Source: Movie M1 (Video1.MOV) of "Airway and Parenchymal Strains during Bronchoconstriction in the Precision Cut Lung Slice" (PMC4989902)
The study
The authors develop image analysis that tracks tissue displacement and strain in living 250 µm lung slices from wild-type C57Bl/6 mice, filmed after adding drugs that act on airway smooth muscle.

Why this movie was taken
It shows displacement vectors over one representative slice. Single grey transmitted-light panel, no fluorescence; red arrows are computed displacements of small regions relative to a reference image just before drug addition. The large round white opening is the airway lumen, with a thin dark outline; large pale areas around blood vessels are agarose. Methacholine (0.1 mM, contractile agonist) is added at 0 s and chloroquine (1 mM, intended relaxant) at 600 s, with methacholine still present. The original recording was 1 frame per 2 s for about 20 min; the 120 frames are probably subsampled (interval unsure). No clock or scale bar; the field is probably about 1.5 mm wide.

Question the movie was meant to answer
How do the airway wall and surrounding tissue move over time after each drug, in what direction, and how far from the airway?

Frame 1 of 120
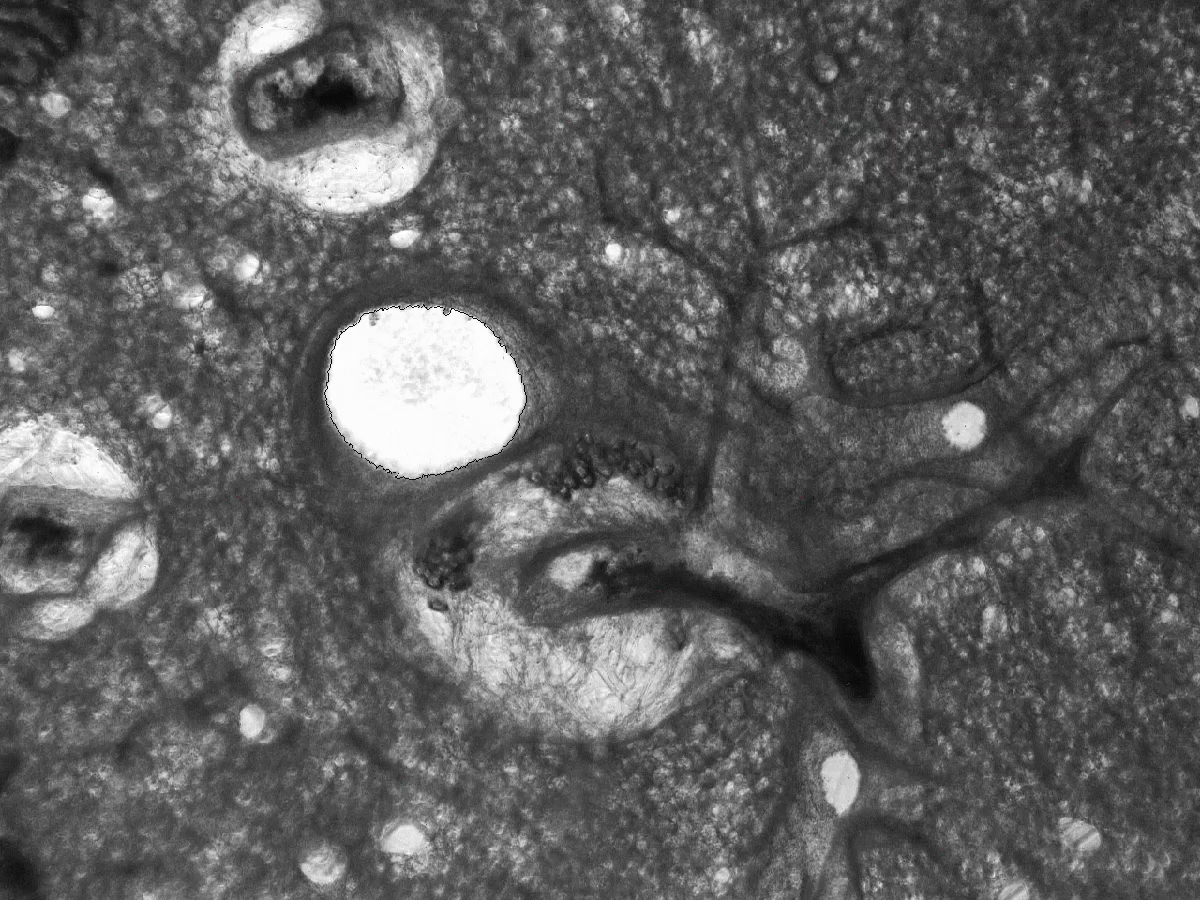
The airway is at rest and open: its lumen is wide and nearly round, roughly 250 µm across if the field is about 1.5 mm, and no displacement arrows stand out in the surrounding tissue. The dark band around the lumen is the airway wall, where epithelium lines a ring of smooth muscle too thin to resolve here. Outside it, the mottled parenchyma is a mesh of alveolar septa whose attachments tether the wall outward. The neighbouring vessels sit in pale agarose-filled cuffs, and the largest cuff lies close against one side of the airway, so the wall probably has softer, less uniform support there.

From other work, methacholine activates muscarinic M3 receptors on the muscle, and Gq and IP3 signalling releases stored calcium, often as oscillations. Calcium-calmodulin then activates myosin light chain kinase, and actomyosin shortens the ring. Chloroquine, a bitter-receptor agonist, can oppose this, probably by suppressing calcium signalling.

With no nerves firing or breathing stretching the slice, the contest is between muscle force and the elastic pull of the septa. The experiment asks how far the muscle's pull spreads into the parenchyma, whether it is even around the airway, and whether the tissue recoils when the muscle relaxes.

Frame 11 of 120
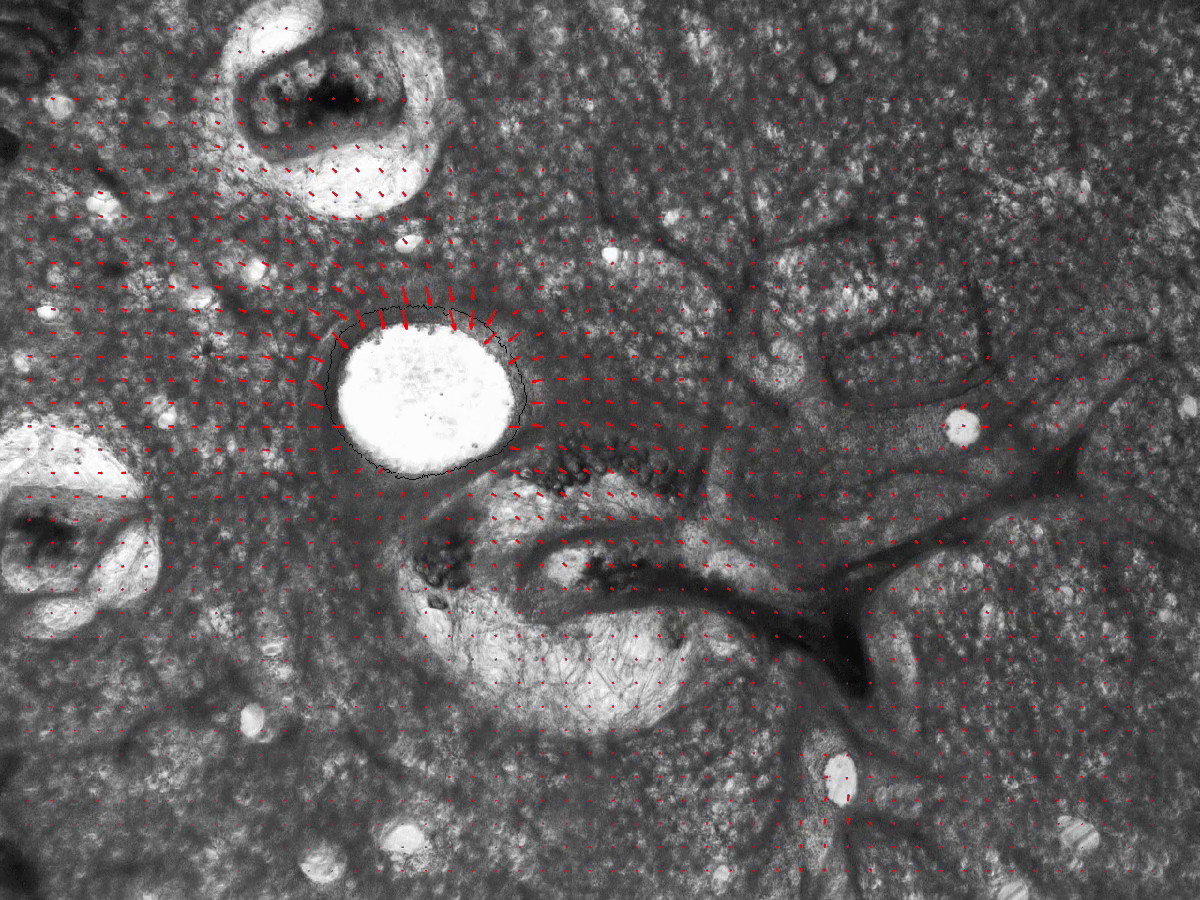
The airway smooth muscle has begun to shorten, narrowing the lumen by roughly a quarter of its area. The tissue stayed still until about frame 8; the wall then drew inward over three frames, first where it faces the upper and branching vessels, then on the opposite side. Two much smaller openings alongside the limbs of the branching vessel narrow in the same frames, by roughly a third and a quarter. They are probably small airways, since in rat slices acetylcholine contracts airways but leaves resting vessels unchanged (PMC1592489). Without a clock, the quiet period could be pre-drug baseline or the delay for methacholine to diffuse in and trigger calcium release; the shared onset fits muscle activating nearly together across the slice.

The septa transmit this pull: arrows point toward the airway and shrink with distance, yet remain detectable more than a lumen diameter away, including around the neighbouring vessels. The wall facing the large cuff moves least, about 5 µm, so the lumen's centre shifts toward it. This weakens my suggestion of softer support there; the shared connective tissue may instead anchor the airway to its companion vessel, or the muscle may pull unevenly. The thin dark outline stays behind, so it marks the starting lumen edge.

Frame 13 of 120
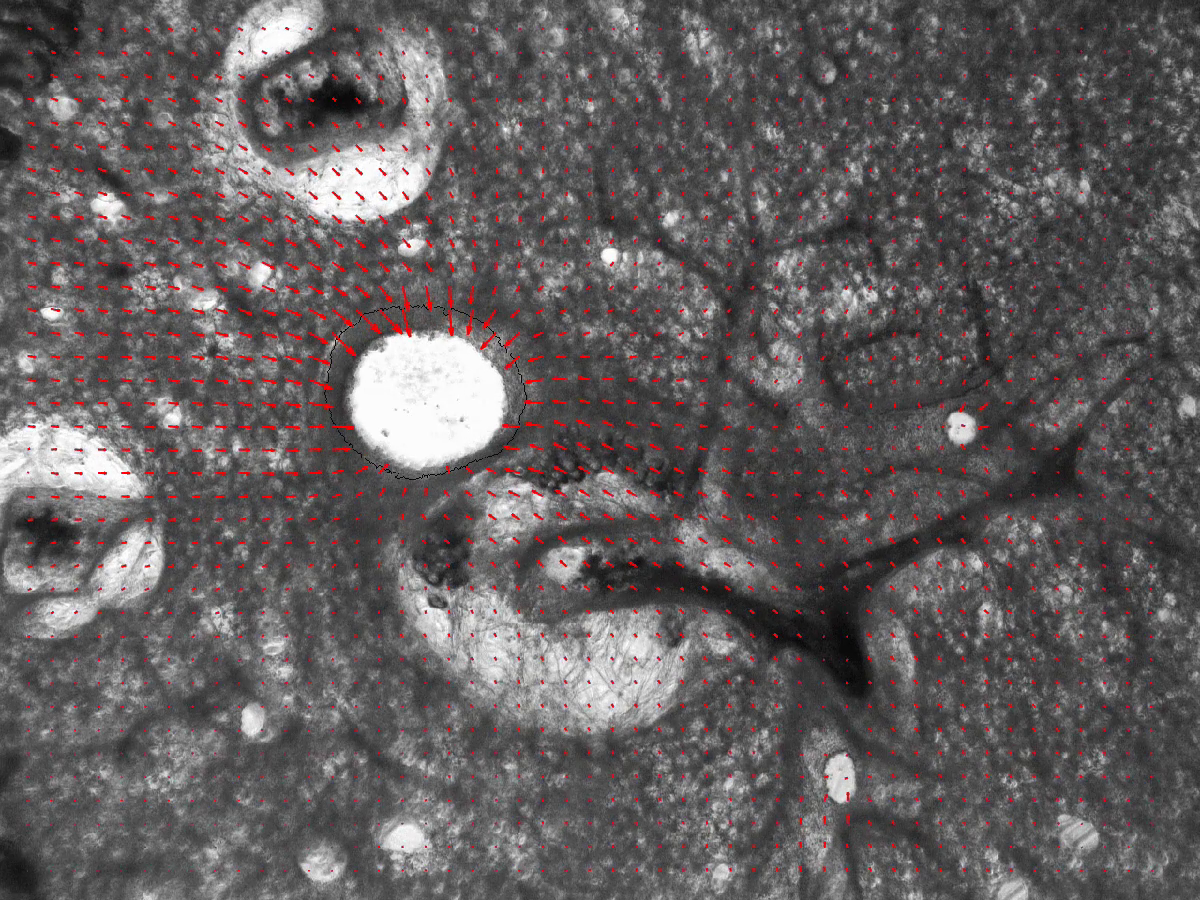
The airway smooth muscle keeps shortening, though each step is now smaller, and the lumen has lost nearly 40% of its starting area. The wall beside the large cuff is lifting inward too, but by only about 4 µm since frame 11, against 8-16 µm elsewhere, so that side restrains the wall rather than fixing it in place. The wall's dark band widens as the lumen shrinks, as expected if nearly incompressible tissue is squeezed into a smaller ring. The two small openings by the branching vessel have now lost about half and a third of their area, so several airway segments are contracting at once.

The parenchyma and vessels are drawn in over several lumen diameters, including part of the large cuff. My earlier note that displacement fades with distance holds only loosely on the side away from the branching vessel: tissue near the wall has moved about 19 µm, and tissue near the field's edge still about 12 µm. Around the upper vessel the arrows deviate from a purely radial direction. That region is partly carried and partly stretched, perhaps because it is less firmly held or because the smaller airways beyond the main one add to the pull.

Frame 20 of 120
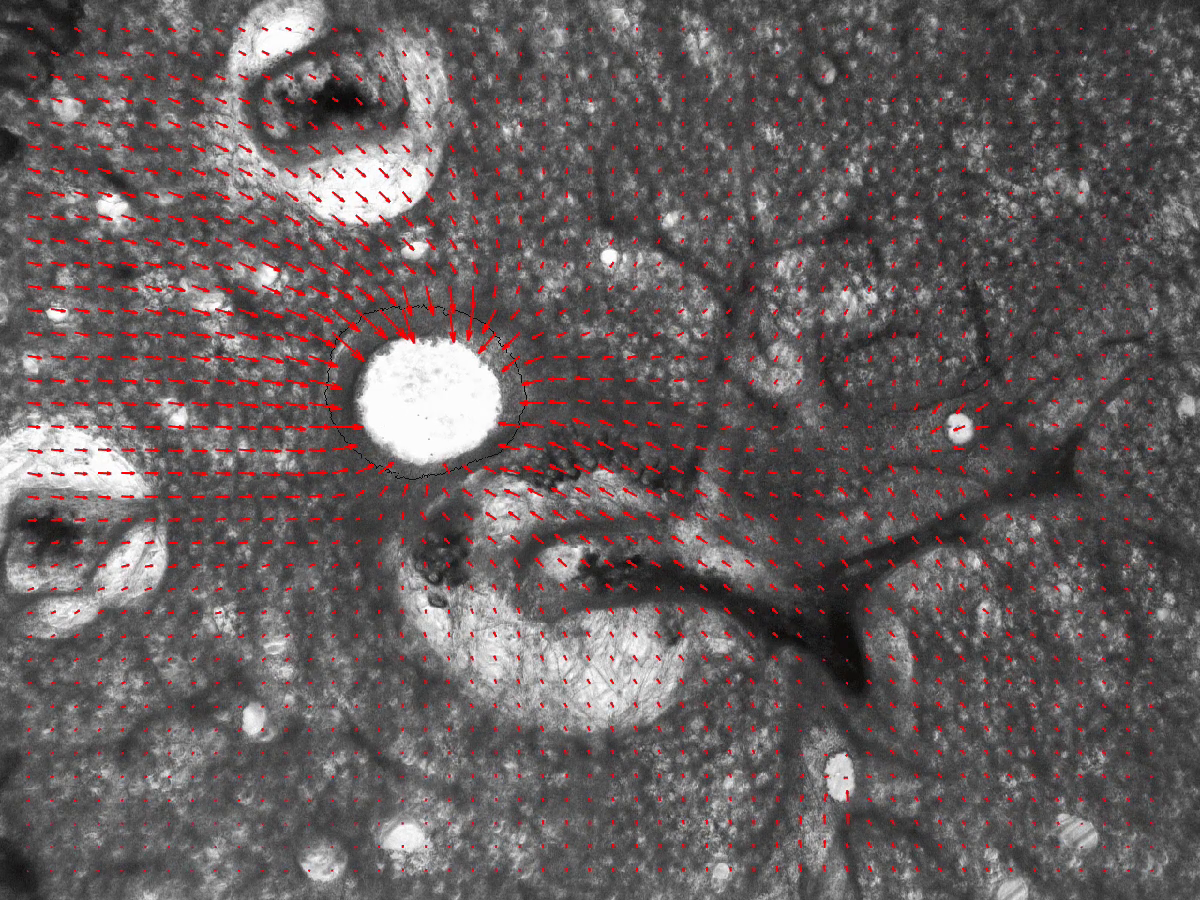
The airway smooth muscle finishes its fast shortening and passes into a much slower phase. Most of the further narrowing comes in the first three frames, bringing the lost lumen area to about 45% by frame 16; it then rises by less than one percentage point per frame, to about 47%. The lumen stays open, probably because muscle force, which falls as the ring shortens, now nearly balances the load from stretched septa and a thickened wall. From other work, continuing calcium oscillations and slow myosin cycling can sustain such tone; no twitching or re-widening of the lumen shows here. The two small openings slow at the same time, having lost about 60% and 40%.

The parenchyma slows with the wall, as expected of an elastic mesh following the muscle with little lag. On the side away from the branching vessel, displacement falls from about 28 µm near the wall to about 19 µm near the field's edge, so distant tissue moves roughly two-thirds as far. The band between airway and branching vessel is also drawn in, by about 23 µm, while tissue beyond the cuff moves only about 6 µm. The pull therefore runs mainly along one axis, through the airway and the smaller contracting openings. Their added pull may explain this, though a loosely held slice edge could contribute.

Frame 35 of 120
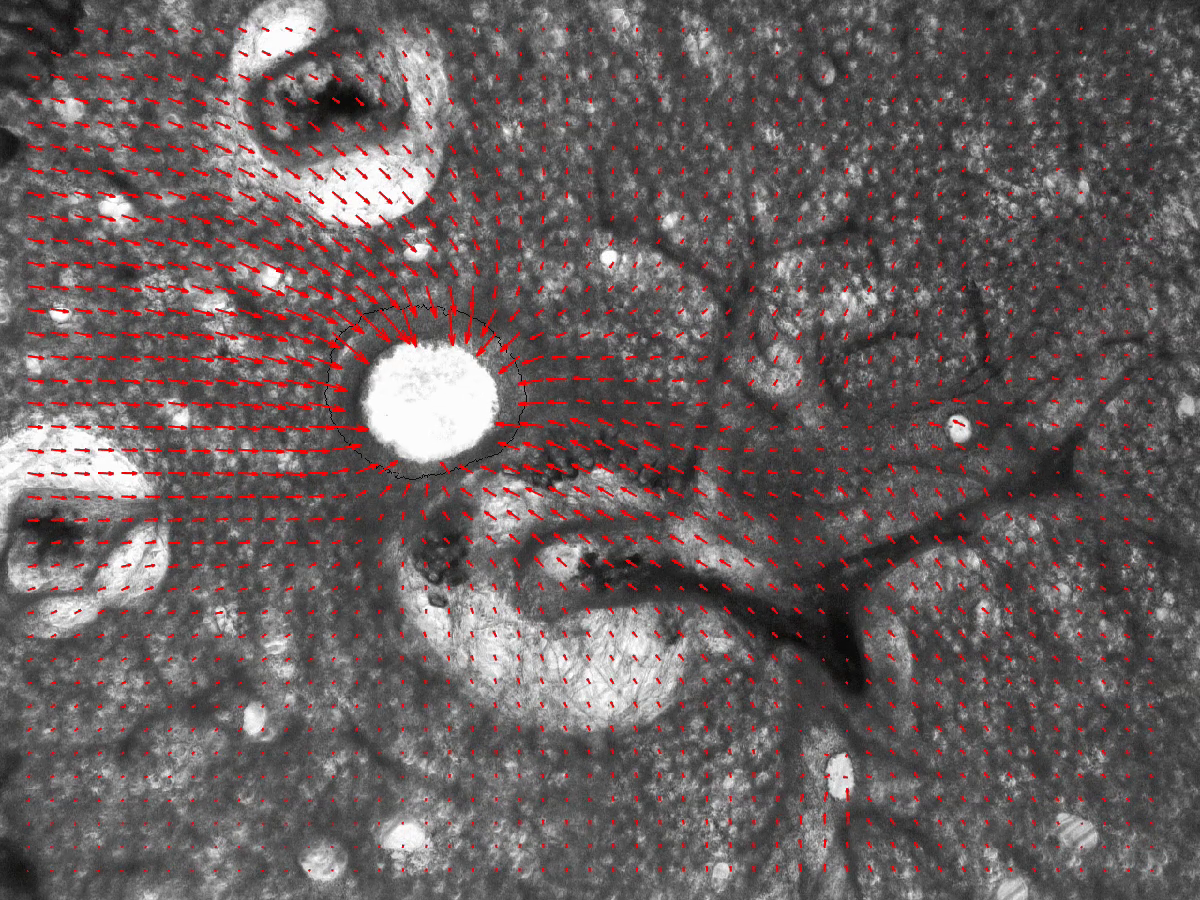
The airway smooth muscle is still shortening, but now as a slow creep: the lumen loss rises gradually from about 47% to about 53% of its starting area over fifteen frames. The two small openings creep alongside, to losses of nearly 70% and 45%, so the balance between muscle and load is still drifting throughout these airways. The muscle probably keeps gaining ground through slow actomyosin cycling, helped by Rho-kinase signalling that keeps myosin phosphorylated. Septal collagen and elastin may also relax under sustained stretch, lowering the load. Displacement alone cannot separate these causes, and no re-widening suggests relaxation yet.

The walls facing the upper vessel and away from the branching vessel still make most of the inward movement, about 6 µm each, while the cuff-side wall shifts by only about 1 µm, so restraint there persists. On the mobile side, away from the branching vessel, alveolar tissue follows by about 5 µm near the wall and 4 µm near the field's edge. This added motion fades with distance much as the fast-phase motion did, so the region is still both carried along and stretched, with the peribronchial tissue lengthening most.

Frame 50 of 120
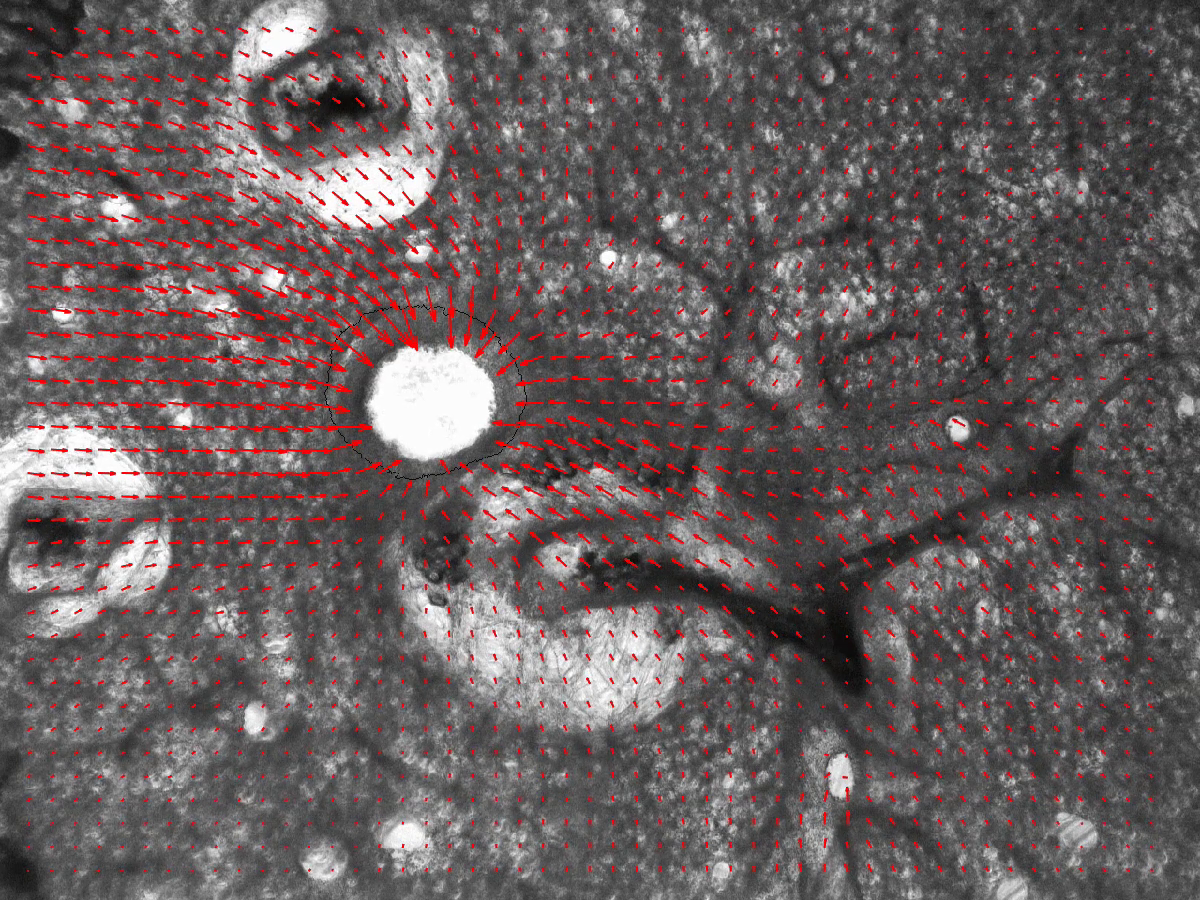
The airway smooth muscle is still creeping shorter, taking the lumen loss from about 53% to roughly 58% of its starting area, with no pause, twitch or re-widening. The two small openings follow, reaching about 74% and 50%. Because the pace is only slightly below that of the previous fifteen frames, the muscle has probably not reached its shortening limit. Methacholine therefore still sustains net contraction, and nothing yet suggests that chloroquine is acting.

The added narrowing is slightly more even around the ring: the cuff-side wall moves in by about 2 µm and the other sides by 4-6 µm, and the lumen's centre hardly shifts. Restraint beside the large cuff is thus less marked than through frame 35 but still present, though these differences are near the limit of what I can resolve.

On the side away from the branching vessel, alveolar tissue advances by only about 3-4 µm, and tissue near the opposite field edge by less than 1 µm. Most of the total displacement is thus held over from the fast phase. The septa appear to remain loaded, probably storing elastic energy that could help reopen the airway if muscle force falls.

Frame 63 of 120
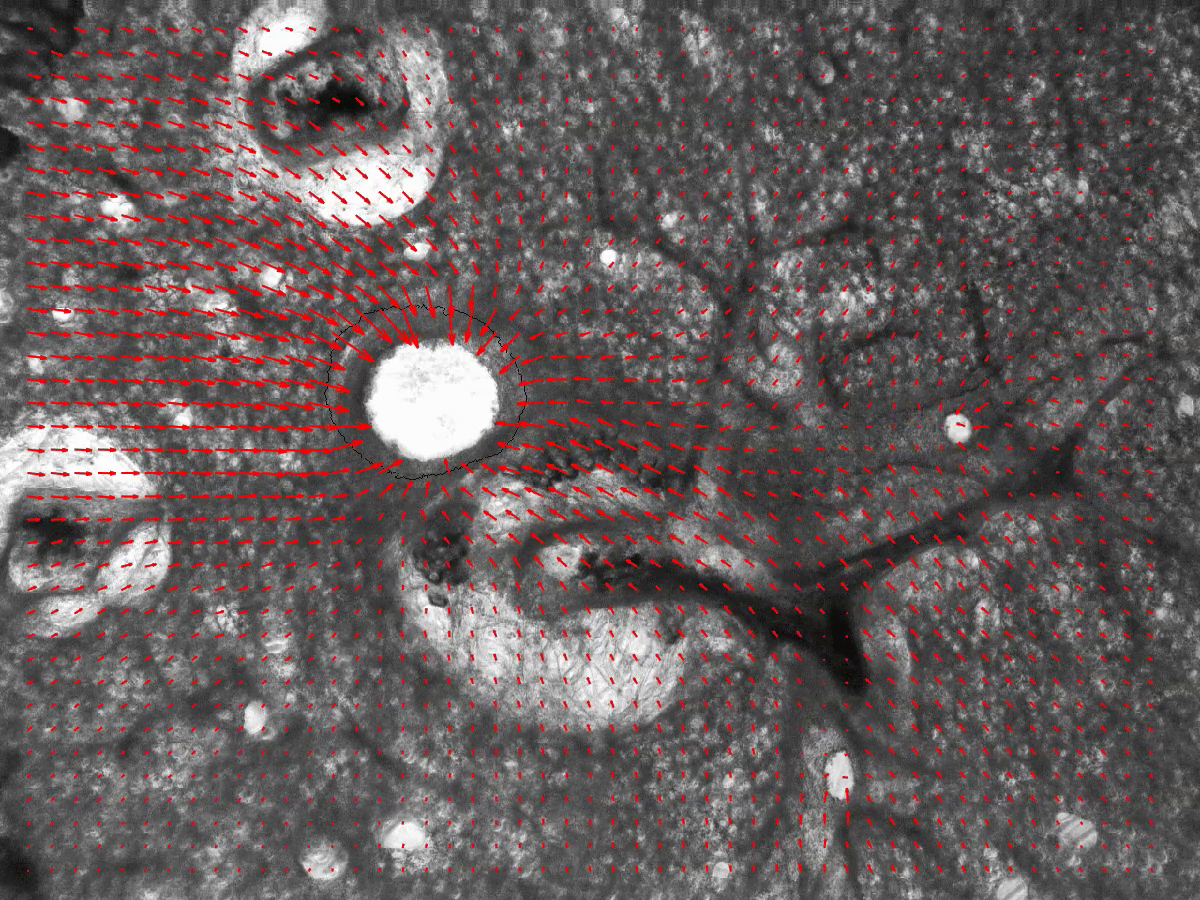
The airway has begun to reopen: its smooth muscle is losing net force, so the load on it can pull the ring wider. The creep flattened out by about frame 58, with roughly 60% of the lumen area lost; the lumen then held to frame 62 and widened in a single frame to about 55%. The two small openings by the branching vessel widen in that same frame, from about 74% to 62% lost and from 51% to 45%. My suggestion that the muscle had not reached its limit now looks doubtful.

If the frames are about 10 s apart, chloroquine was added near frame 61. At that frame the whole field shifts by about 1 µm without reopening, as a solution change would do. Widening of three separate airways one or two frames later is hard to explain by that nudge and fits early relaxation. With methacholine still present, chloroquine probably lowers calcium signalling, letting myosin phosphatase outpace myosin light chain kinase.

The walls facing the upper and branching vessels retreat most, about 7-8 µm, and the cuff-side wall least, about 3 µm. Nearby parenchyma drifts back by only about 2-5 µm, which supports stored septal recoil, but most inward displacement remains.

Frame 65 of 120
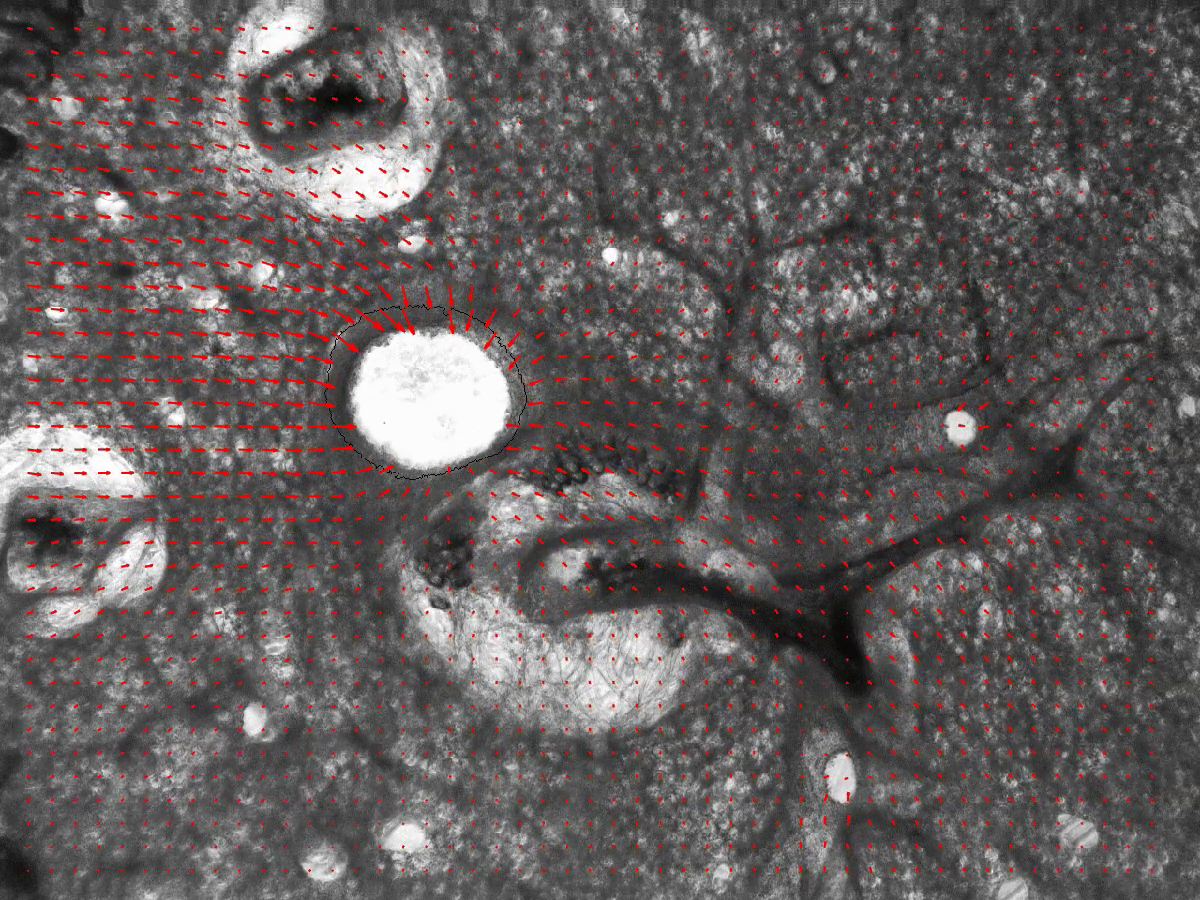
The airway smooth muscle is now relaxing quickly. Lost lumen area falls from about 55% to roughly 36% in two frames, with widening in both steps, and the two small openings reopen alongside. This sustained reopening makes a brief solution-change disturbance unlikely and fits chloroquine overriding methacholine. From other work in mouse slices, chloroquine reduces both calcium oscillations and the calcium sensitivity of contraction (PMC3995634). Muscle force is probably falling as myosin light chains lose phosphate and cross-bridges detach, though the frames show only the mechanical result.

The wall retreats on all sides, by about 10 µm beside the cuff, 13-14 µm facing the vessels and 20 µm on the mobile side, and its dark band thins as the ring lengthens. The cuff-side wall lies closest to its starting edge, about 6 µm short, because it had moved least.

The septa recoil with the wall and little visible lag, supporting stored elastic energy as the reopening force. Arrows shorten around the upper vessel, and tissue between the airway and branching vessel loses about half of its displacement in these two frames. Tissue across the mobile side still lies 17-22 µm from its starting place. That region is recovering too but has further to return; residual muscle tone or slow tissue recoil could explain the remainder.

